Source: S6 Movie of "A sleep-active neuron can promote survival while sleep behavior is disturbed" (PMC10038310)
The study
The authors change the activity of a single neuron, RIS, by expressing mutant ion channels in it, and test how this affects sleep behaviour and survival in first-stage (L1) larvae arrested by starvation.

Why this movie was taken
It is one of six sample movies, one per strain, from the experiment comparing overall neuronal activity with movement. This larva is RIS::unc-58gf(strong): RIS strongly expresses a mutant channel with a sodium leak current, intended to overactivate it. All neurons express the calcium sensor GCaMP6s (shown in grey, brighter when calcium rises). The larva, starved about 48 h, is free to move in an agarose microchamber (about 110 x 110 x 10 µm). Left: fluorescence image. Right (empty in the first frame): plots of neuronal activity (top; head neurons measured as one combined signal) and head speed in µm/s (bottom) against time, 0 to 3 h. One image per 10 s for 3 h; 1 s of movie is 1 min. No scale bar.

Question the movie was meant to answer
How do overall neuronal activity and movement vary over 3 h in this larva, and how do they relate to each other?

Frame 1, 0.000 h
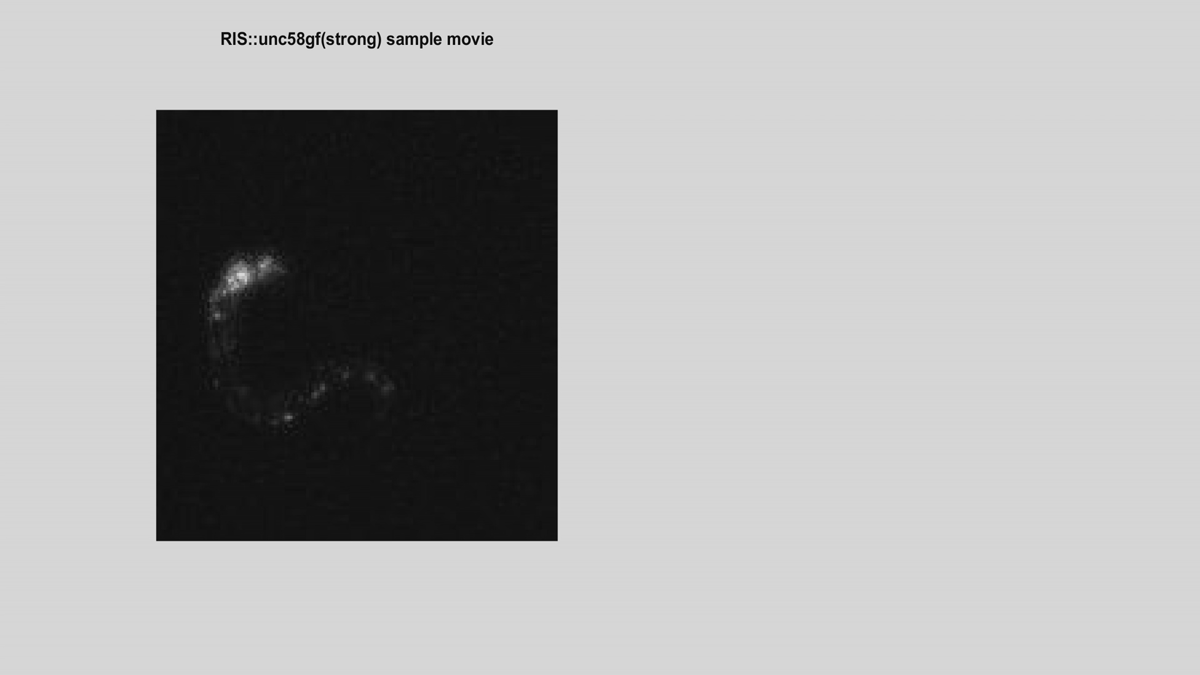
The nervous system of a starvation-arrested L1 larva is being filmed through GCaMP6s in all its neurons. The brightest signal marks the head, where ganglia crowd around the nerve ring, the circuit that integrates sensory input and directs movement. Dimmer, separate spots along the body are probably mostly ventral cord motor neurons, with tail neurons at the far end. The head's brightness partly reflects its dense packing of neurons, so changes over time will say more than this head-to-tail difference.

RIS lies among these head neurons but cannot be singled out here. In other work, RIS depolarizes at sleep onset and releases inhibitory signals, notably FLP-11 neuropeptides, that quiet neurons and stop locomotion. Arrested larvae normally alternate between wakefulness and sleep. The UNC-58 sodium leak should depolarize RIS tonically, which could deepen quiescence. Alternatively, a constant leak could blunt the timed RIS activation that starts a sleep bout. The movie tests which outcome global activity and head speed support.

For now, the head neurons have clear calcium signal and the body holds a deep curve with an opposite bend toward the tail. That posture fits crawling, but a pause could look the same, so one frame cannot establish sleep or wakefulness.

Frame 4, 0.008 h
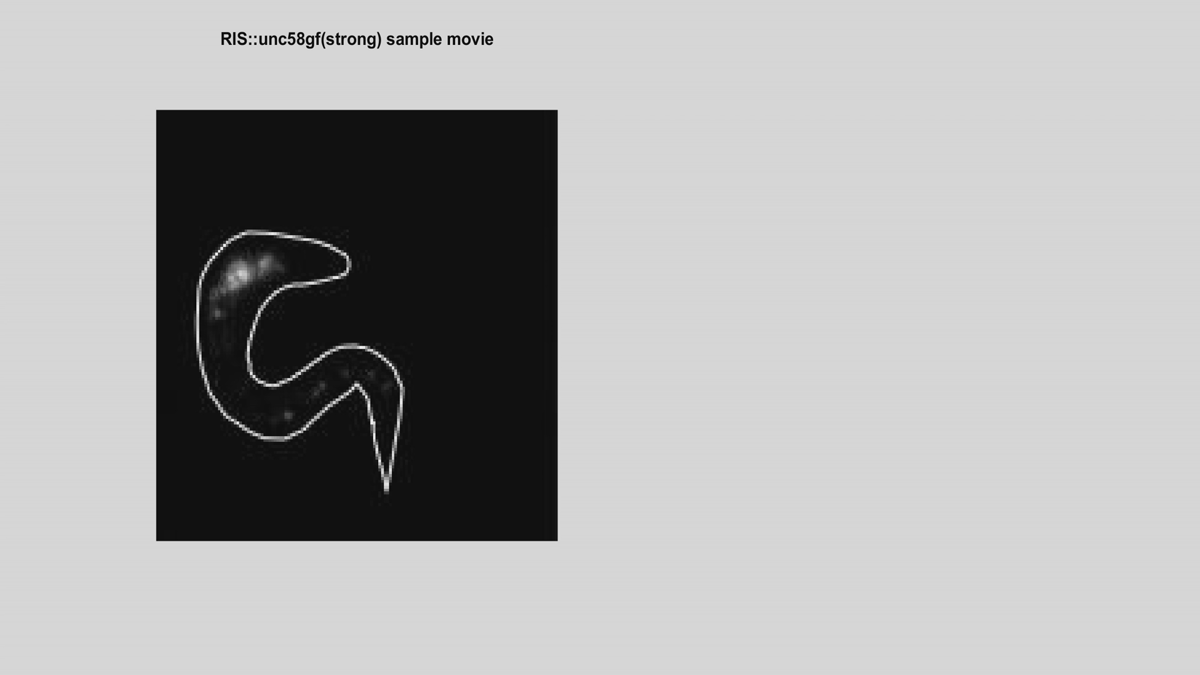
The larva's nervous system shows no real change here: the head ganglia and the body neurons keep the same positions and pattern. This cannot yet be read as sleep, because the movie may simply be holding one image while the authors mark the animal. The slightly dimmer signal, with a darker background, is probably a display change caused by adding the outline, not a drop in calcium.

The drawn body outline adds anatomy. The bright neurons sit well behind the nose, as expected for *C. elegans*, where most head neuron cell bodies cluster around the nerve ring and sensory neurons send thin dendrites forward to the nose tip. Those processes are too faint to see here. The two bright patches are probably ganglia on either side of the ring. The hindmost spots may still be tail neurons, since the narrow tail beyond them should be mostly skin and carry few cell bodies.

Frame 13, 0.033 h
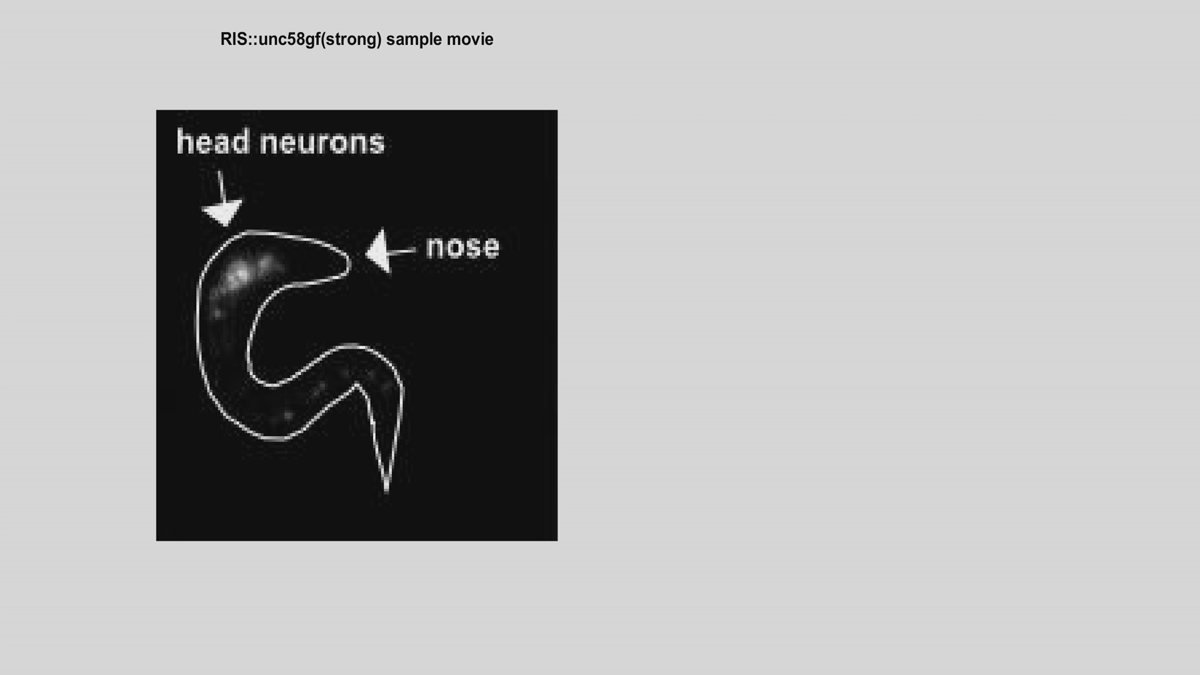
The larva's nervous system shows no change: the head ganglia, the body neurons and the posture are identical while labels are added. This supports the earlier suspicion that a single image is being held, so the stillness says nothing yet about sleep, and the time labels probably do not count recording time here.

The labels confirm the nose and the head neurons behind it, settling which end is anterior. They also mark the cell group whose combined calcium will be followed. RIS is one cell among well over a hundred in the head, so its own depolarization should add little to this sum. What the signal can report is the effect of RIS on the rest of the network: if overactive RIS imposes sleep, head calcium should fall as the head stops moving. If the leak instead weakens RIS's sleep-promoting output, calcium should stay high with continued movement.

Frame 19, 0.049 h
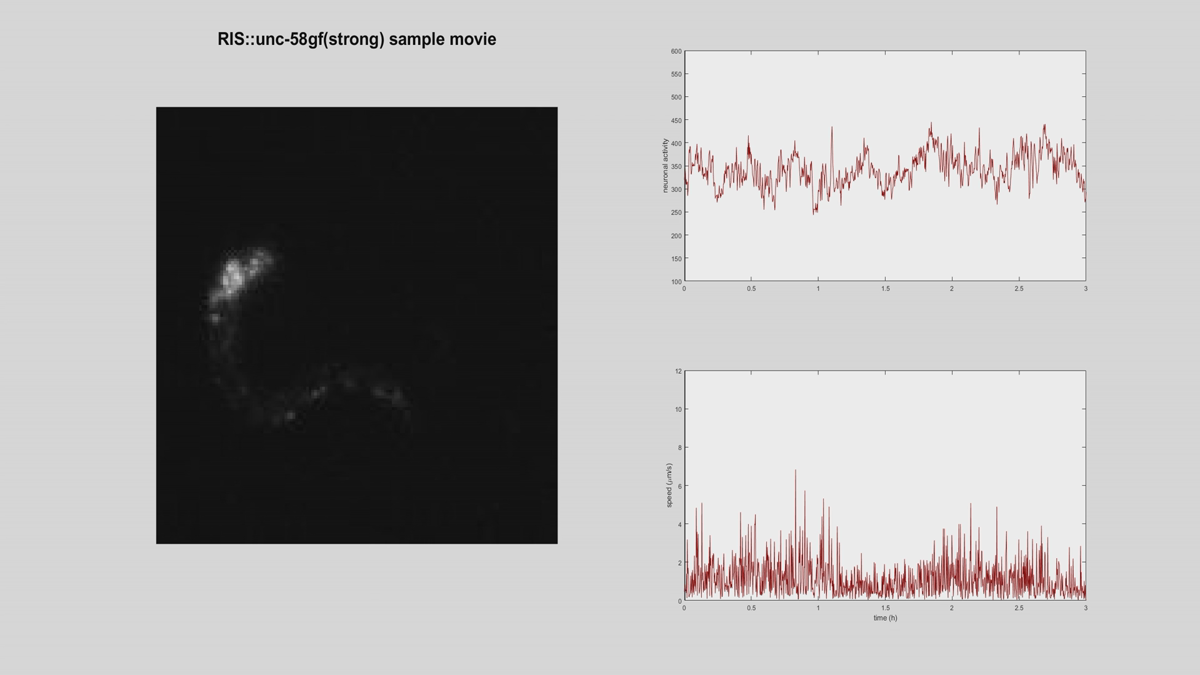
The larva is awake enough to make small posture changes: now that the recording is running, the head ganglia swing slightly and the hindmost neurons shift as the body bend relaxes a little. The head keeps a clear GCaMP6s signal throughout, and the slightly brighter look is too small to call a rise in activity.

The plots, already showing all 3 h, say more. Head calcium fluctuates between about 245 and 445 without any long collapse, while head speed flickers from near zero to a few µm/s. Movement weakens from about 1.15 to 1.75 h, yet calcium is not held down: it rises near 1.35 h. Its deepest dip, near 0.97 h, is short and lies between two of the fastest bouts, with a brief lull in speed beside it. So the two are only loosely coupled here.

That favours the blunted-RIS alternative over deep, imposed sleep. Probably a steady leak prevents RIS's sharp activation at sleep onset, but RIS calcium is not resolved, and one larva cannot prove it.

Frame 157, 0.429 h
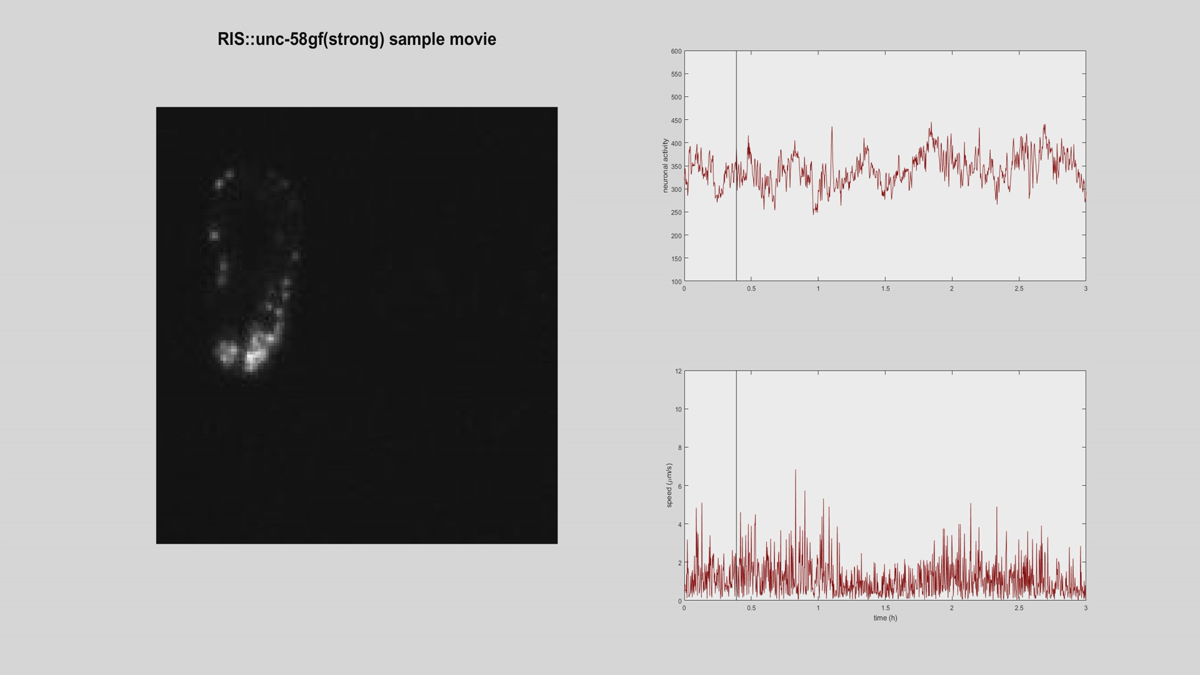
The larva is awake and moving: by about 0.39 h on the plot cursor, its motor circuits have taken the body from an open curve through folds, an S-bend and near-closed loops, with the head reversing direction several times. Such repeated whole-body repositioning needs coordinated motor neuron and muscle activity and argues against lasting sleep here. The loops themselves are probably shaped by confinement, since the body is longer than the chamber is wide. The calmest stretch, about 0.30–0.35 h, is no pause: the head eases back and forth at one end of the loop and keeps clear GCaMP6s signal.

Head calcium rises to nearly 400 around 0.1 h, falls to about 280 near 0.25 h, then recovers to about 340. Head speed still flickers around 1–2 µm/s during that dip, supporting the loose coupling noted before. RIS overactivation is therefore not holding this network silent, though its own output remains unseen.

The ventral cord motor neurons now probably stand out as a row of spots. Their changing brightness could reflect locomotor calcium, but body rotation or focus could explain it too.

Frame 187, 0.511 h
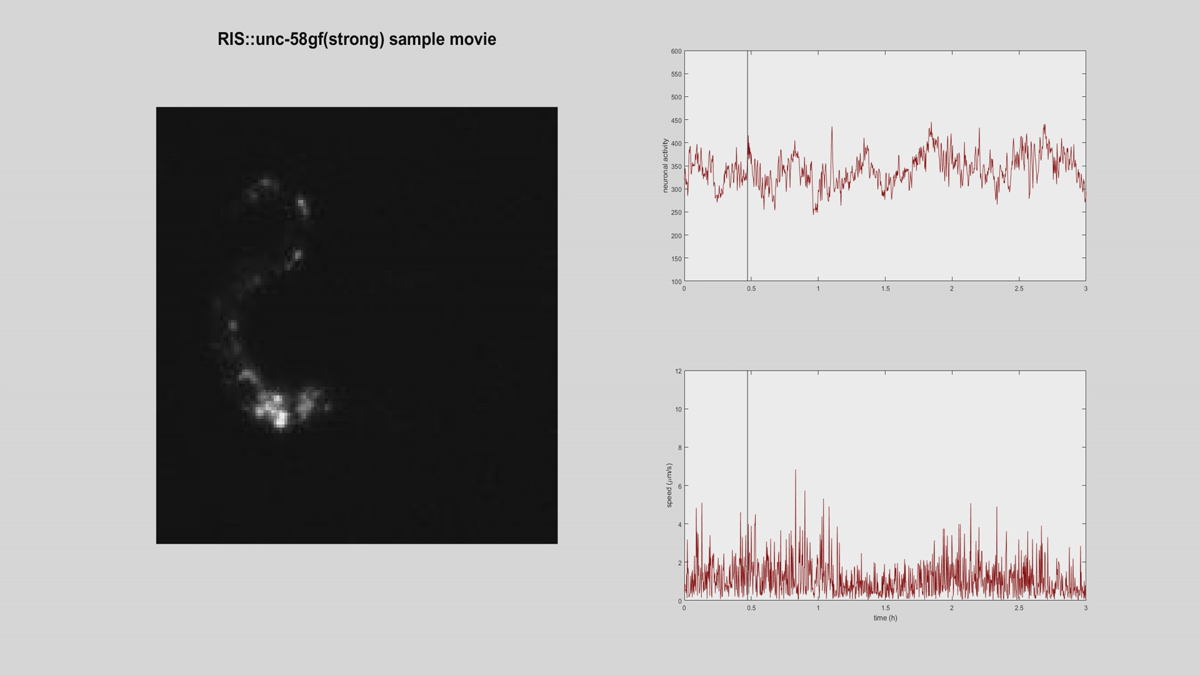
The larva's motor circuits shuttle it back and forth around its own loop and then drive a forward run that opens the body out, so it is awake over these roughly five minutes. The head swings several times between the two ends of the loop, facing the same way around each time, while the tail is drawn in or pushed out in step. That fits the whole body sliding along its own path under alternating forward and backward command. The largest jump comes near 0.42 h, and the head does not settle in one place for even a minute. In the last minute it runs nose-first down and out of the loop, and the body unfolds into an S.

Head calcium climbs from about 340 to a short peak near 410 by the cursor (about 0.48 h), and several head neurons look brighter. Here calcium and activity rise together, as awake locomotion does in other work, so the loose coupling noted earlier does not rule out coupling during vigorous bouts. RIS itself remains unresolved, but whatever inhibition it releases is probably too weak or too steady to suppress this bout.

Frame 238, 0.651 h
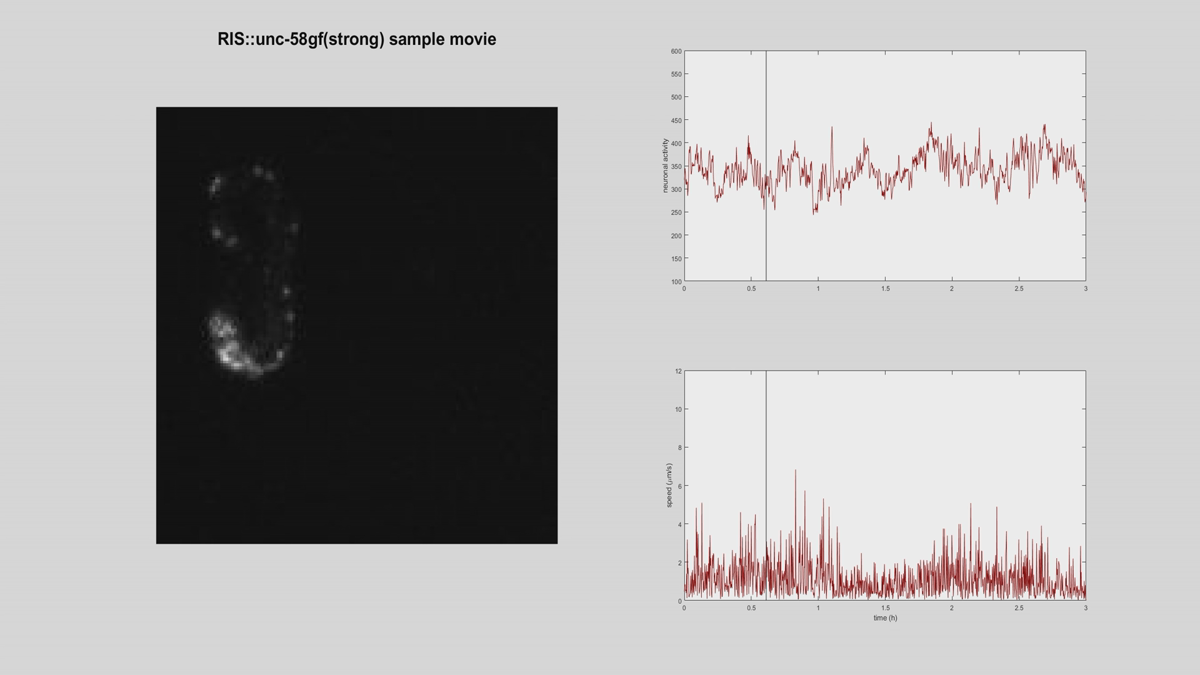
The larva stays awake and its motor circuits drive a fast reversal as its head calcium falls. After about a minute of small advances and retreats at one end of the loop, the head stretches outward. Within about twenty seconds it is then pulled back along the body's path to the opposite end, with the tail emerging behind the loop. Plotted head speed reaches about 4.5 µm/s. The larva later backs further, pushing the tail far out, then draws it in and curls into a hook. In the last minute or so the head stays near one end while the tail curls, but that is too short to call a sleep bout.

Head calcium drops from its peak near 410 to about 255–300 by the cursor (about 0.61 h), and fast movement occurs during this fall. So the rise seen with movement earlier does not hold as a rule. RIS might be partly damping the network, but the head neurons also change from distinct clumps to a more continuous strip, so body roll or focus may contribute to the fall.

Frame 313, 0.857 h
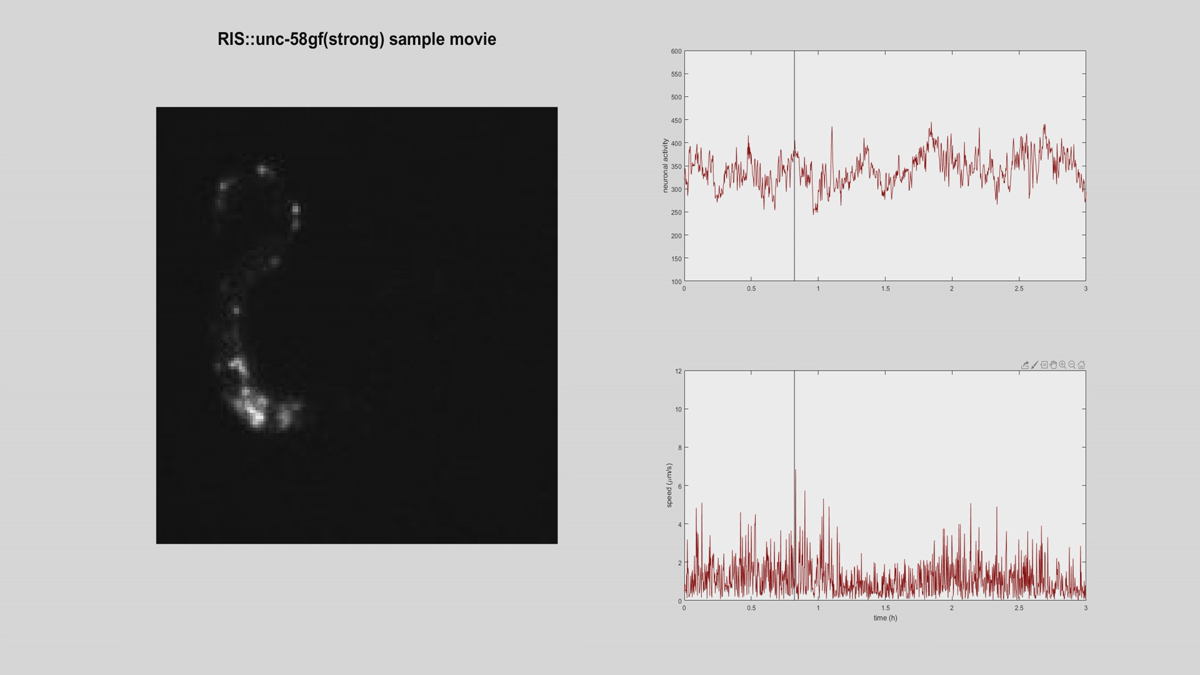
The larva's motor circuits keep shuttling it along its loop, and for several minutes the net movement is backward. From about 0.65 to 0.73 h the head slips from the loop's inner side over the top, down the other side, around the far bend and back, with the nose always trailing. That amounts to nearly one full lap in reverse, broken by small advances. It then hovers at one end until, near 0.79–0.80 h, it runs forward out of the loop and the body opens into an S. Head and neck motor neurons probably switch the side on which they contract muscle there. A forward passage between views cannot be fully excluded, but backing is the shorter path at each step.

Head calcium dips to about 255 near 0.67 h while the larva is still changing position, rises briefly to about 385 as the head backs around the far bend, and reaches about 400 by the cursor (about 0.82 h), with head speed peaking near 3–4 µm/s. Vigorous movement coincides with high calcium again, but the preceding dip without lasting stillness keeps the coupling loose. If the leak makes RIS release inhibitory signals, they are not enough to prevent this; RIS itself remains unresolved.

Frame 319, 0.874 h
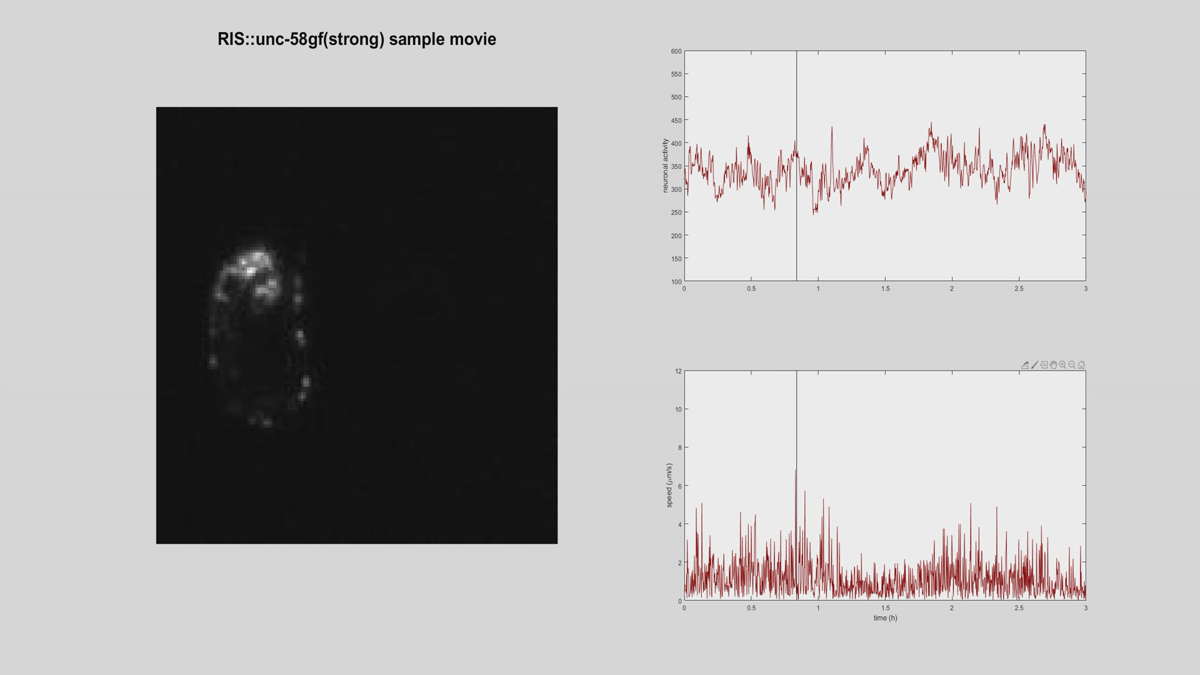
The larva's motor circuits switch it into fast backward crawling, an escape-like reversal that shows it is awake. The tail leads along the curve and the head withdraws along the body's path, first from the far end of the loop to its side, then round the opposite end. The largest shift takes roughly ten seconds, with slower backing before and after.

In other work, AVA and related command interneurons drive A-type motor neurons in reversals (PMC5780044), while B-type motor neurons drive forward crawling. Probably the same switch acts here, though these cells cannot be identified.

Head speed reaches its 3 h maximum of almost 7 µm/s in this reversal. Head calcium stays near its local high, about 370–400, so vigorous movement and high network activity coincide again. The chronic leak in RIS evidently leaves the reversal circuit able to act strongly; whether RIS output is weak or merely insufficient remains unresolved.

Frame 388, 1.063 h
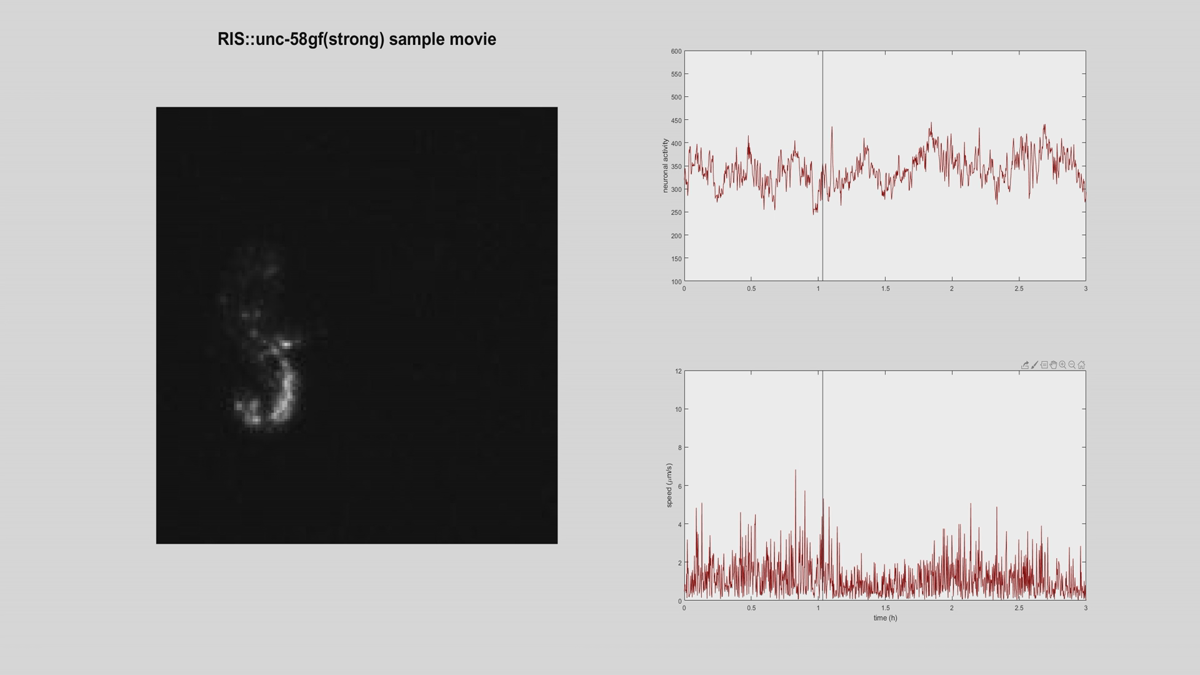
The larva's motor circuits drive some of the recording's fastest movement, then drop into a slow, open-bodied state of about two minutes with the lowest head calcium of the recording. Near 0.86 h the head runs to the far end of the loop and back within about forty seconds. It next backs once around the whole loop (about 0.89–0.91 h), tail leading, and runs forward into an S. The larva then backs up, and from about 0.96 to 1.0 h its body lies open in a wide U with the tail far out. It afterwards coils tightly, holds for under a minute and returns to loops, ending strongly curled.

Head calcium drops from about 350 to about 250 in under a minute as the U forms, stays low while it is held, then recovers to roughly 350 by the cursor (about 1.04 h). Head speed falls below about 1.3 µm/s for the first minute of the dip, then rises again; peaks above 5 µm/s lie on either side. Low calcium and weak movement thus coincide briefly, but the head keeps shifting, so this is not a clear sleep bout. RIS could be transiently damping head neurons. A RIS-independent change of state is also possible, and so is head roll, since the head ganglia look thinner and more drawn out in the U.

